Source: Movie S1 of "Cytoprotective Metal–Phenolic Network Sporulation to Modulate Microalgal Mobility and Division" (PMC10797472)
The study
The authors coat living single-celled microalgae with a thin artificial shell, a metal-phenolic network (MPN) made by mixing tannic acid with metal ions such as Fe3+, and test what the shell does to cell behaviour. The main species is Euglena gracilis, a microalga with no cell wall but a thin, flexible pellicle of protein strips. "Eug@MPN3" means E. gracilis after three coating cycles.

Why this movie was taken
It compares the mobility of native E. gracilis and Eug@MPN3. Two fields of view are shown side by side. The left panel is most likely native cells and the right panel Eug@MPN3; this is inferred from the movie's caption and the look of the cells, as no clearly readable label was available. The images look like colour transmitted-light microscopy without a fluorescent marker; the green is taken to be the cells' own pigment. No clock or scale bar is visible in the frames checked, and the frame interval, playback speed and scale are not stated.

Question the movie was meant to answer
How do E. gracilis cells with and without the MPN coating compare in their movement?

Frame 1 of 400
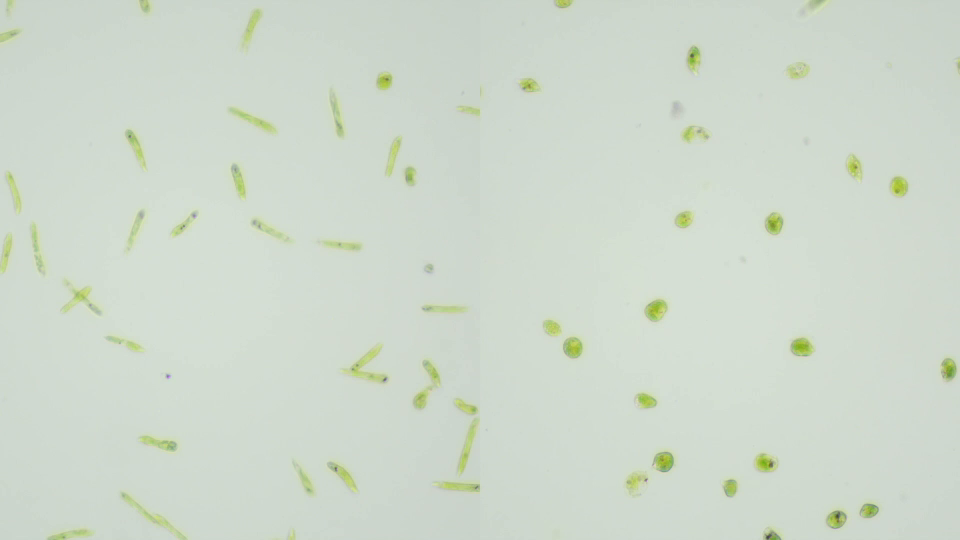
Euglena gracilis is a single cell that swims by beating one long emergent flagellum, which arises from a pocket at its anterior end and normally pulls the cell forward as it rolls [PMC11588070]. Its surface is a pellicle of interlocking protein strips beneath the plasma membrane, backed by microtubules. In other work, sliding between these strips lets the cell bend, round up and crawl (metaboly). The experiment asks whether a tannic acid-metal shell on this surface interferes with movement, perhaps by stiffening the pellicle, hampering the flagellum or stressing the cell.

The two populations already differ in shape. Most presumed native cells are extended, slender rods, the usual swimming form, with only a few rounded. Presumed Eug@MPN3 cells are mostly short ovals, spheres or stubby spindles with a pointed end, at most about twice as long as wide, with chloroplast pigment packed into a compact body; a few look pale or patchy, possibly damaged. Only one, blurred and cut off by the upper edge, looks elongated. Rounding is a common Euglena stress response, so the coated cells may have contracted during treatment and then been held that way by the shell, but this frame cannot separate stress from mechanical locking. Some cells carry a dark spot near one end that could be the eyespot, although others have several dark granules. Flagella are not resolved, and one still frame says nothing yet about motility.

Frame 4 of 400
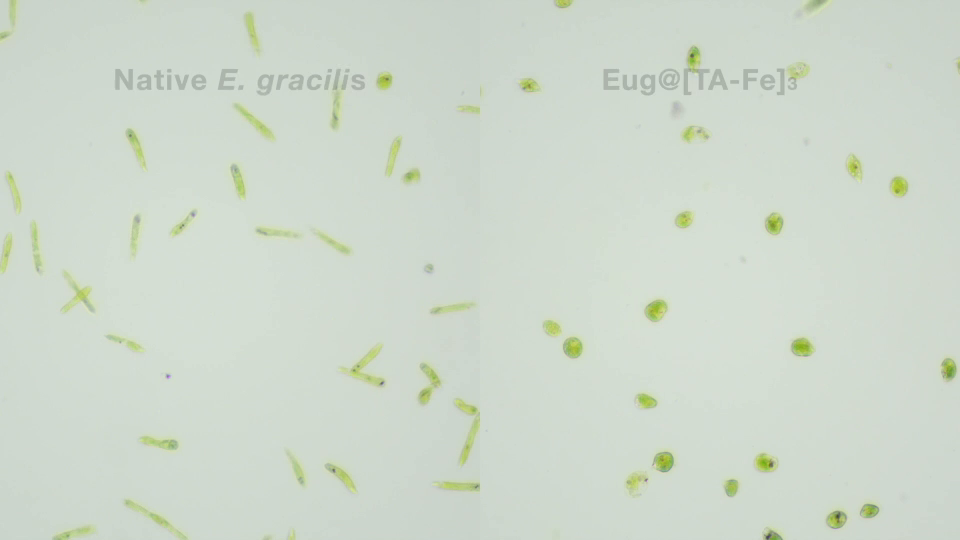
Several native cells are turning, so at least part of this population is actively motile. Slender rods pivot by roughly 10-35 degrees while their centres barely shift. Neighbours turn in opposite senses, including two end-to-end cells that swing different ways, and other rods nearby stay still. That mixture argues against fluid flow or stage drift and suggests each cell is driven by its own flagellum. In other work, *Euglena* turns when the flagellum changes its beat, for instance in response to a change in light. Here the flagella remain unresolved, so that mechanism is probable rather than seen. The rods stay long and mostly straight, so pellicle-driven rounding is not needed to explain the turning.

The rounded coated cells keep their positions, orientations and outlines. One coated cell does move: the elongated, blurred one at the upper edge slides narrow end first by a small fraction of its length further into view. For the rounded majority the stillness fits suppressed propulsion, but the interval is too short to show lasting immobilisation or distinguish a restrained flagellum from a lost flagellum or a stressed cell. Labels now confirm the panel identities and that the shell is tannic acid-iron.

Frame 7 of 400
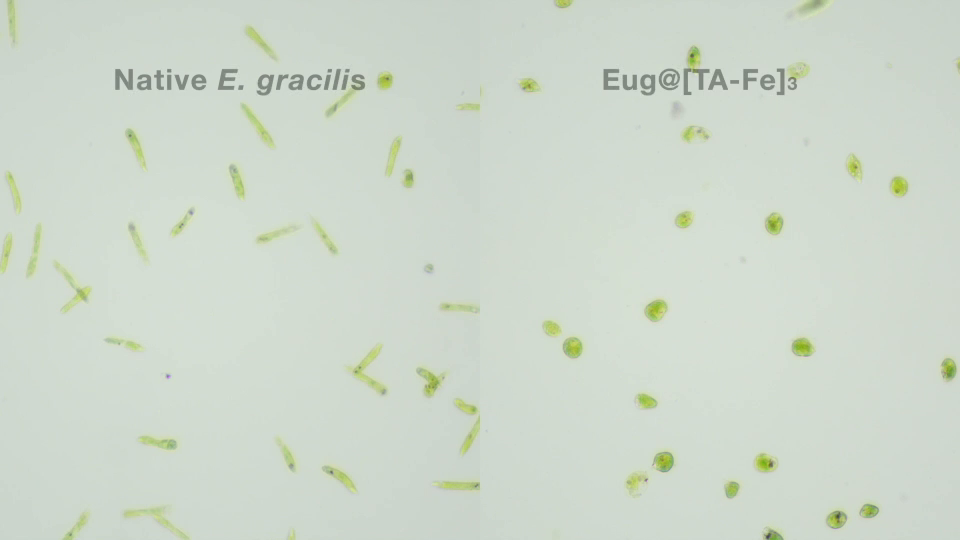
The native cells keep spinning in place, so their flagella are probably producing turning torque with little net forward thrust. Several rods have swung about 20-45 degrees, and the adjacent end-to-end pair still turns in opposite senses. One rod swings its tail more than its dark-tipped end, while others rotate near mid-body. In other work, strong light makes *Euglena* give up straight swimming and rotate on the spot [PMC5325543]; microscope light could be doing that here, but cells pinned near the glass could also pivot. What looked like one very long rod near the lower edge is two overlapping cells, now splayed into a V.

One short, oval native cell also reorients, weakly suggesting that rounding alone need not abolish turning. The rounded coated cells, by contrast, show no clear rotation, translation or shape change, even though round bodies should meet less rotational drag than rods of similar volume. Their stillness therefore points to missing or ineffective flagellar drive, or attachment to the surface, rather than to shape alone. The elongated coated cell at the upper edge keeps advancing, so the coated population is not uniformly still.

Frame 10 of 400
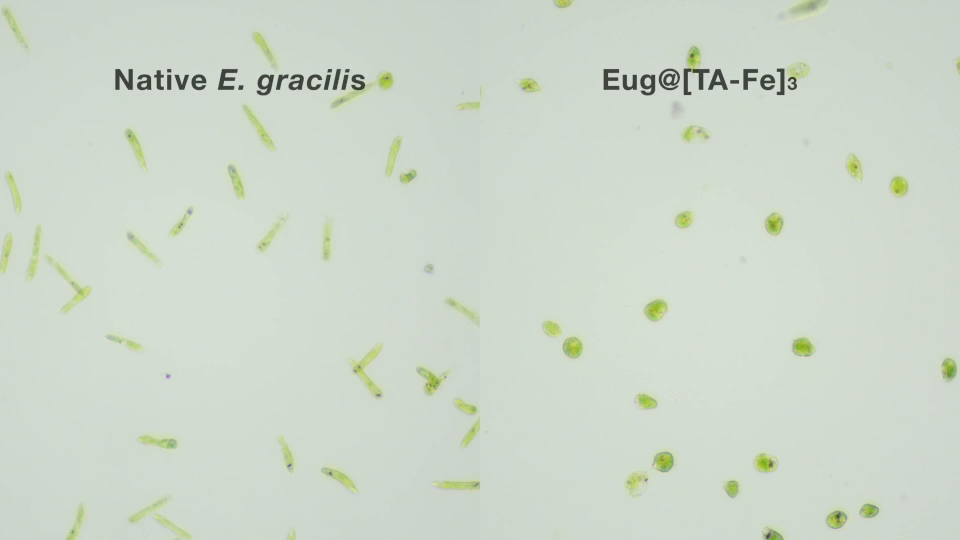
The turning native cells keep rotating in the same sense as before, which points to sustained flagellar torque rather than random Brownian jostling. The formerly end-to-end pair swings another 30-35 degrees in opposite directions with each centre nearly fixed. Rods near the upper and lateral edges of the native field turn by about the same amount. A nearby rod swings its pale tail widely while its dark-tipped end moves little, as if held or braked there. The short oval native cell also changes orientation markedly, strengthening the case that a compact body can still turn, although rolling or a small shape change could contribute.

Several native rods remain still, so flagellar activity probably varies within this population, or some cells are stuck. The motion arrives as one jump after repeated identical images, so the stops and starts are not beat-and-rest cycles.

The rounded coated cells again hold position, orientation and shape, extending their contrast with the native cells without revealing its cause. The elongated coated cell swings slightly and slides further into the field, narrow end leading, so at least one cell in the coated sample may still swim.

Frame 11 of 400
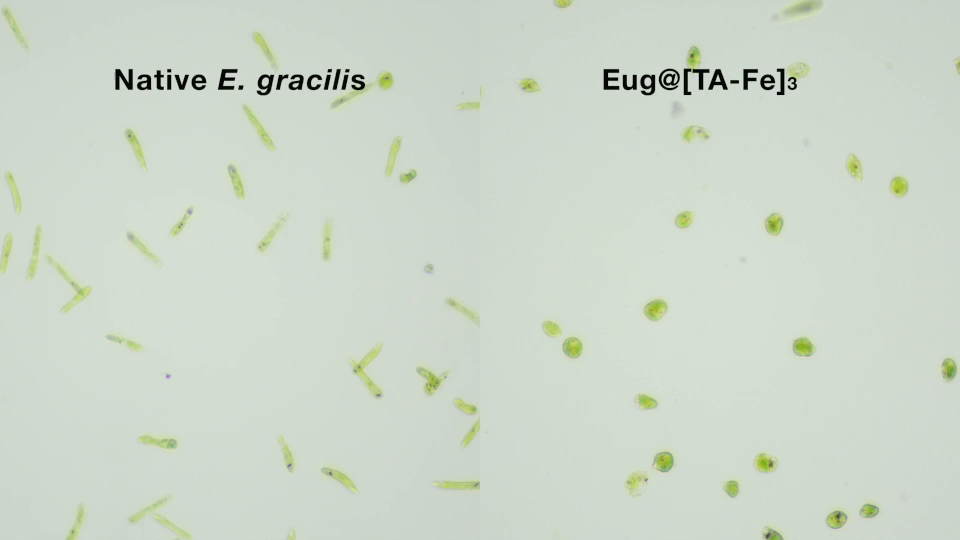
The native cells show no new turning: every rod, the splayed pair and the short oval cell keep the same angle and outline. Since this field advances in jumps between repeated images, that probably reflects a repeated image and does not show that flagella have paused.

Among the coated cells, the rounded ones also stay put, but the elongated, blurred cell at the upper edge of their field goes on advancing, narrow end first, by about a tenth of its length in this single step. Such a cell could have escaped full coating, or kept a working flagellum and its extended shape beneath the shell. Its blur suggests it lies at a different depth from the others, perhaps free of the glass, so passive drift is also possible. The same heading has held since the start, which drift and swimming could both produce, so the contrast between the two populations otherwise stands.

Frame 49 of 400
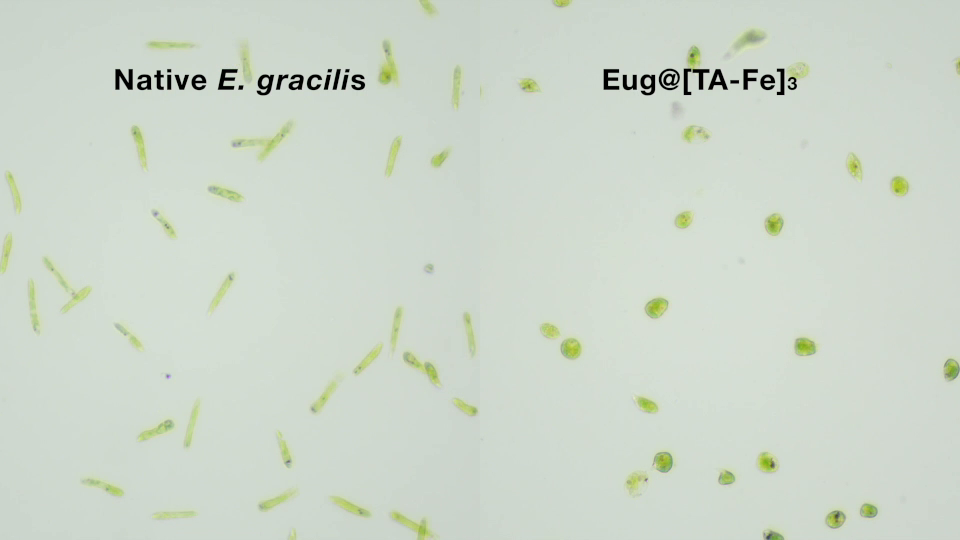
Some native cells now travel as well as turn, so their flagella probably produce net thrust on wandering, strongly curved paths. One rod of the splayed pair turns repeatedly and separates from its partner, which barely moves; the two were overlapping, not joined. A rod in the open centre sweeps steadily through more than 100 degrees while drifting about a body length or more, and another crosses toward that pair. Others, including the dark-tipped rods, pivot slowly with little displacement, and a few do not move, suggesting drag or adhesion at the glass. The rods stay extended, so propulsion does not rely on visible metaboly.

Among the coated cells, the elongated one at the upper edge has moved inward about a body length. Nearby rounded cells hardly shift, so it probably swims, although flow at its depth remains possible. One oval coated cell changes shape where it lies: it narrows, lengthens by a little over a tenth and draws out a clear, chloroplast-free point. Its focus is unchanged and the change is gradual, so its pellicle strips are probably sliding beneath the shell. The rest show at most slight shifts or reorientations, so coating goes with strongly reduced, but not abolished, motility and deformation.

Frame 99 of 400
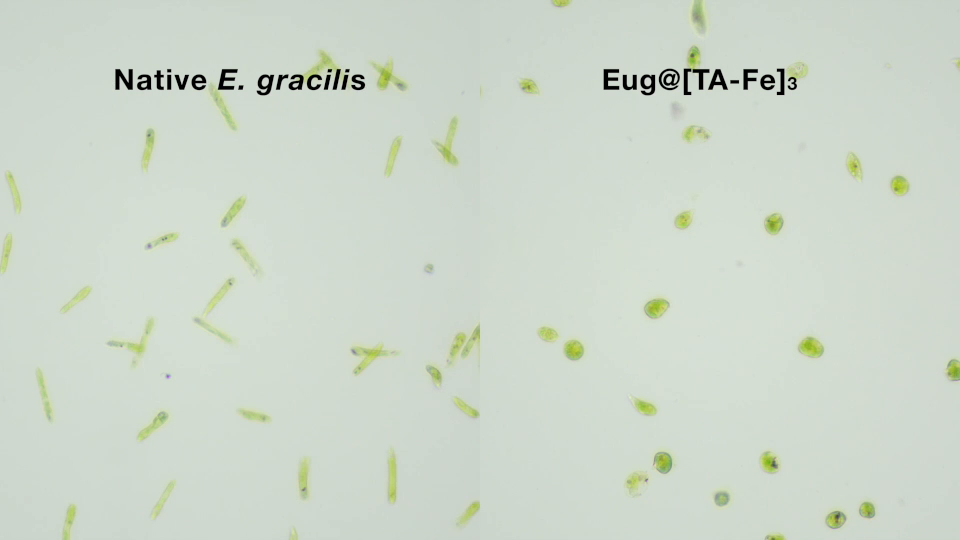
The native cells keep swimming and turning, but each in its own way, so propulsion probably varies with the flagellum and with contact with the glass. One rod leaves its overlapping partner, crosses a slow dark-tipped rod and emerges beyond it, travelling about two body lengths. They separate freely, so they probably lie at different depths. That slow rod and another dark-tipped one rotate steadily through about 70-80 degrees almost in place, whereas a third rod swings and then swings partly back, so torque is not always one-directional. At least one rod never moves. The short native cell travels and sometimes looks longer and tapered, through tilting or a pellicle shape change.

Among the coated cells, the elongated one turns through a large angle and heads back to the upper edge while its neighbours hold still. This strengthens the case for active flagellar drive over flow. The oval cell that began to taper goes on lengthening, to nearly twice as long as wide with a clear drawn-out tip, so a coated pellicle can still deform, probably by metaboly; yet the cell goes nowhere, so deformation here does not bring propulsion. One rounded cell creeps about one diameter and blurs as it leaves the focal plane, so it is not fixed to the glass. Most others only wobble.

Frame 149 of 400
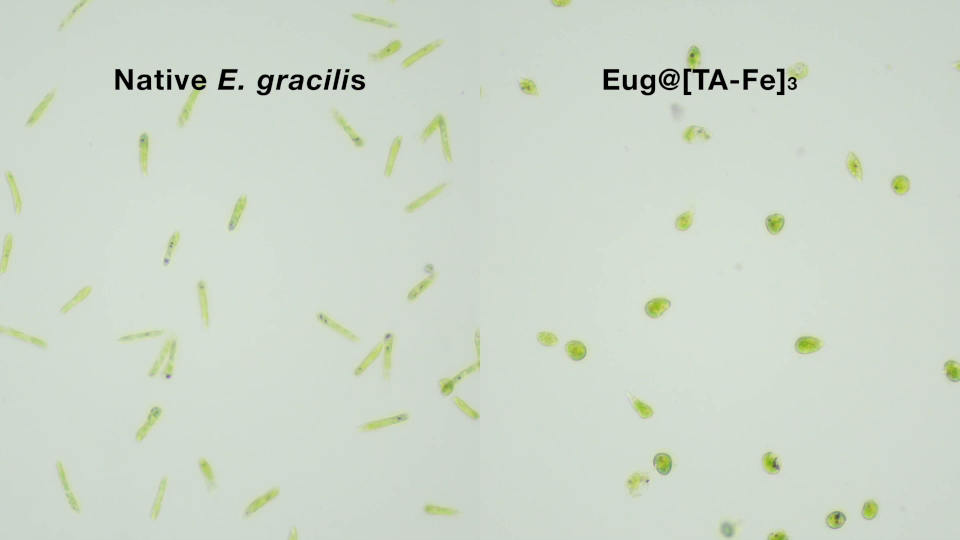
The native cells keep swimming along separate looping paths. The slow dark-tipped rod beside its motionless neighbour turns repeatedly through large angles around nearly the same spot, while other rods cross open water and still others leave or enter the field. Sustained flagellar torque is therefore common, but thrust, or freedom from the glass, varies. A compact native cell near the shared border curls into a bean shape and changes outline as it turns. Tilting could contribute, but the bend suggests metaboly, in which pellicle strips slide, and shows that a rounded native cell can still deform.

The elongated coated cell leaves through the upper edge early in the interval, so the clearest swimmer among the coated cells is gone. A blurred, out-of-focus rounded cell near the lower edge moves one to two diameters, first outward and then sideways, while a faint pale process on it swings round from one side to the other. That turning is hard to get from drift and suggests weak flagellar drive in a rounded coated cell. The tapered coated cell stays drawn out and tilts slightly in place. The others rock or slightly change outline, so they are not perfectly rigid, but none recovers the slender swimming form. Whether the shell restrains them or stress keeps them contracted remains unresolved.

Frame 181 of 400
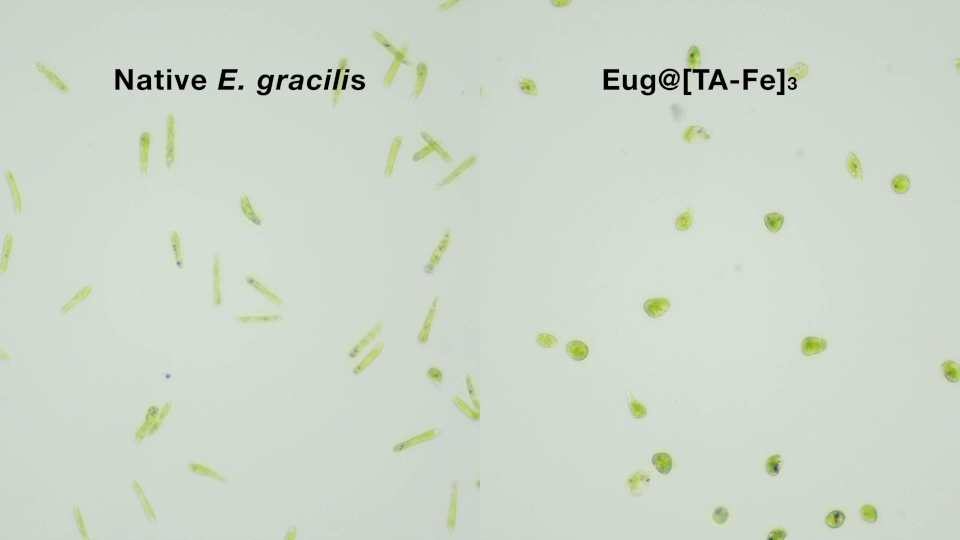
The native cells keep up strong flagellar turning, and slow pivoting proves not to be a permanent state. The rod that circled beside a motionless neighbour swings through roughly half a turn and moves one to two body lengths away, so it was probably only loosely held at the glass. Another rod arrives beside that neighbour and turns the opposite way, again indicating separate flagellar drives rather than flow. A compact cell near the shared border reverses its orientation, curling and then lengthening; tilting may contribute, but pellicle sliding (metaboly) is likely.

One dark tip stays behind as its rod moves off, so it was a stationary speck rather than the eyespot; other dark tips still move with their cells.

The coated cells mostly rock in place. The teardrop-shaped one pivots modestly about its clear tip while its pigmented body starts to round up, probably a continuing pellicle deformation. The blurred cell that had moved outward comes back by about three-quarters of a diameter, with its pale process now trailing round to the other side. A reversal with turning favours feeble flagellar activity over steady drift. None becomes a slender swimmer, so the motility deficit persists.

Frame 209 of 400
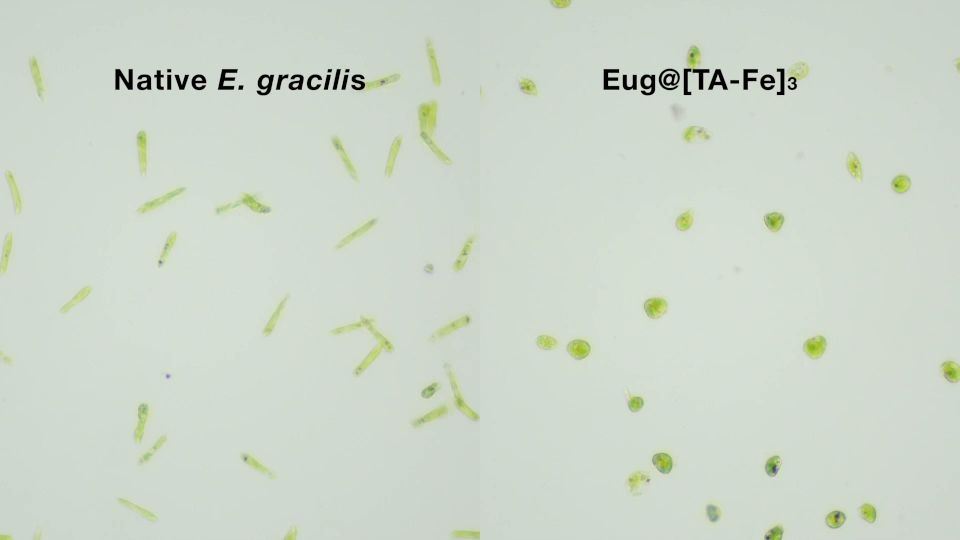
The native cells' flagella keep powering independent movements, and now individual cells change how they use that drive. One rod glides from the shared border into open water, covering two to three body lengths on a fairly direct path, so sustained net thrust is possible. A dark-tipped rod in the centre turns through roughly 60 degrees, pauses, then apparently turns back the other way through a larger angle; a change in beat direction is a likely cause, though brief contact with the glass could contribute. Another rod swims onto the slowly pivoting bent cell and overlaps it. A club-shaped cell near the upper border changes its curvature, probably by metaboly. A second apparent dark tip also proves to be a stationary speck.

The coated teardrop cell draws its pigmented body into a near-sphere, from about 1.7 to 1.2 times as long as wide, while a thin clear tail still projects from it. Body and tail stay in focus and change step by step, so tilting is an unlikely sole cause: the pellicle probably contracts beneath a flexible shell. Others subtly alter outline. The blurred coated cell shifts by less than its diameter; none shows sustained swimming.

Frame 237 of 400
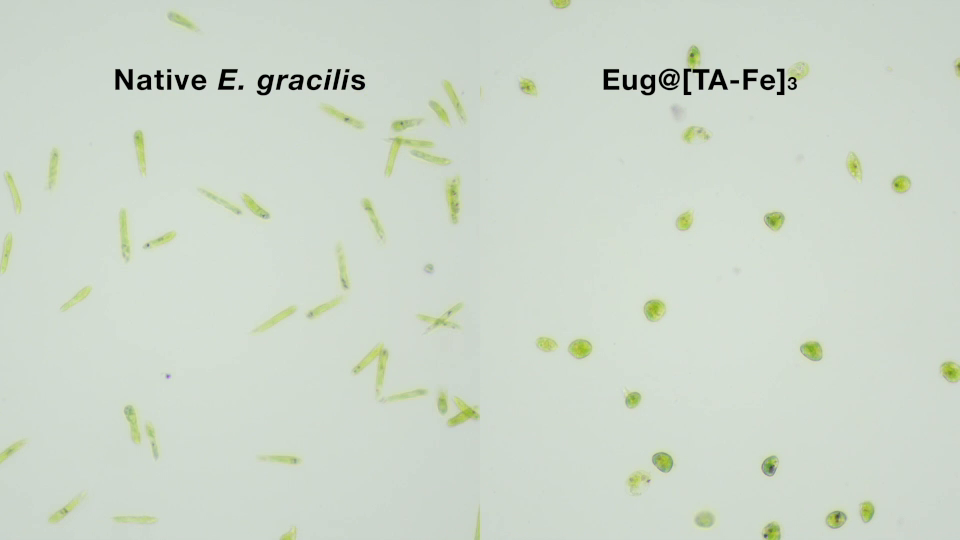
The native cells keep swimming under their own flagellar drive, and they often cross or linger beside one another without their motions becoming coupled. One rod in the open centre glides two to three body lengths, passes over a turning neighbour and comes out on the far side, so they were probably at different depths. The rod that overlapped the bent cell swings repeatedly around it through large angles and separates again, while the bent cell barely turns; the rod may be loosely held there, or steering in tight circles. Beside the motionless rod, one neighbour swims off and another arrives, yet that rod never shifts, which suggests firm adhesion or an inactive flagellum rather than simple crowding.

The former coated teardrop cell pulls in most of its clear tail and becomes almost round, completing a slow contraction that has not moved it as swimming would. The other coated cells still only rock or creep. The blurred one near the lower edge shifts less than a diameter, and another becomes more angular, through tilting or limited pellicle deformation. None swims or elongates in this interval, so their deficit is chiefly in sustained propulsion, with its cause still unresolved.

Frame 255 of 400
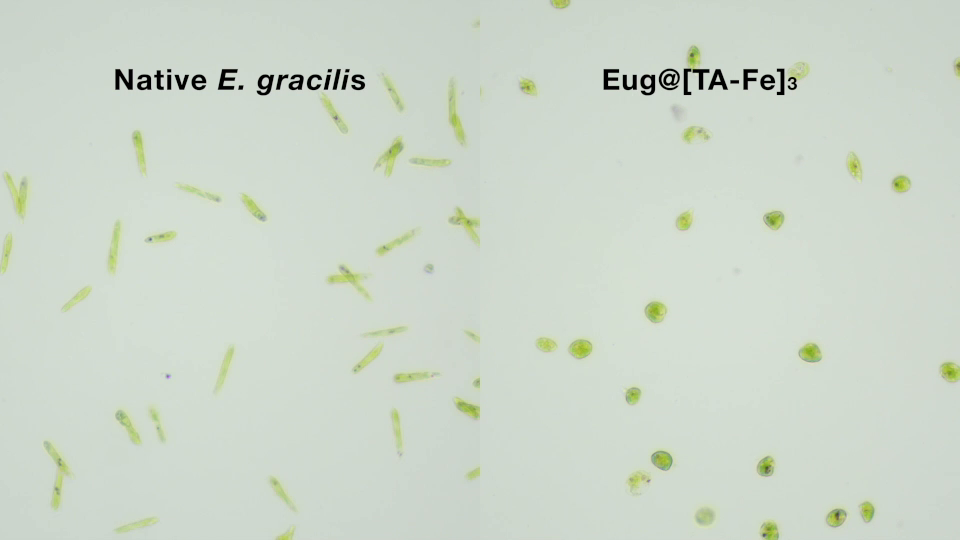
The native cells keep turning under separate flagellar drives, and one cell can reverse its turn. In the open centre, a dark-tipped rod sweeps its tail through roughly 150 degrees while the dark end barely shifts, so that end is probably held at the glass or is the pivot of a tight turn. The rod overlapping it swings upright, then back past its starting angle, while a third rod close by turns about 100 degrees in the opposite sense to the dark-tipped one. Near the shared border, two rods swing away from the motionless rod, which still keeps its angle, favouring adhesion or an inactive flagellum. A club-shaped cell near the upper border curls across its neighbour, probably by metaboly.

The coated cells again stay nearly in place. One pale cell near the lower edge turns narrow and darker, then broad and pale again, probably by rolling or changing depth; weak flagellar torque or passive tumbling could do this. None gains sustained propulsion.

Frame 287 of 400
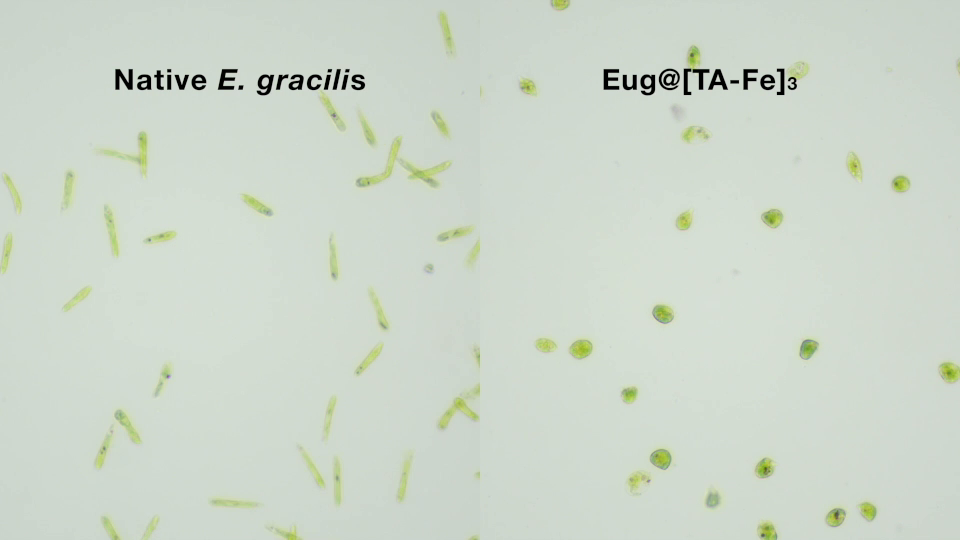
The native cells' flagella keep producing torque in either direction, and the cells stay independent even after close contact. The two dark-tipped rods crossing in the open centre line up, meet briefly at their dark ends, then part and turn in the same sense. One pivots by well over 90 degrees almost in place; the other moves off by less than a body length. A rod near the opposite side of the field turns the other way through about half a revolution, sweeping over a short cell that stays put, which favours flagellar steering over flow. Another rod aligns beside the long-motionless rod, then slides away lengthwise, so contact alone does not trap a swimmer. Near the upper border, a compact cell swings out, lengthens and comes to rest against a neighbour; the resulting "L" is two cells, not one bent one.

The coated cells still show no fast swimming. One rolls into a narrower, darker profile, and the last stub of the former teardrop's tail disappears. The blurred cell near the lower edge advances about one diameter and now shows a narrow point on its leading side, which fits weak self-propulsion better than tumbling, though its depth hides the flagellum. A neighbour begins to put out a small clear point, a hint of pellicle movement.

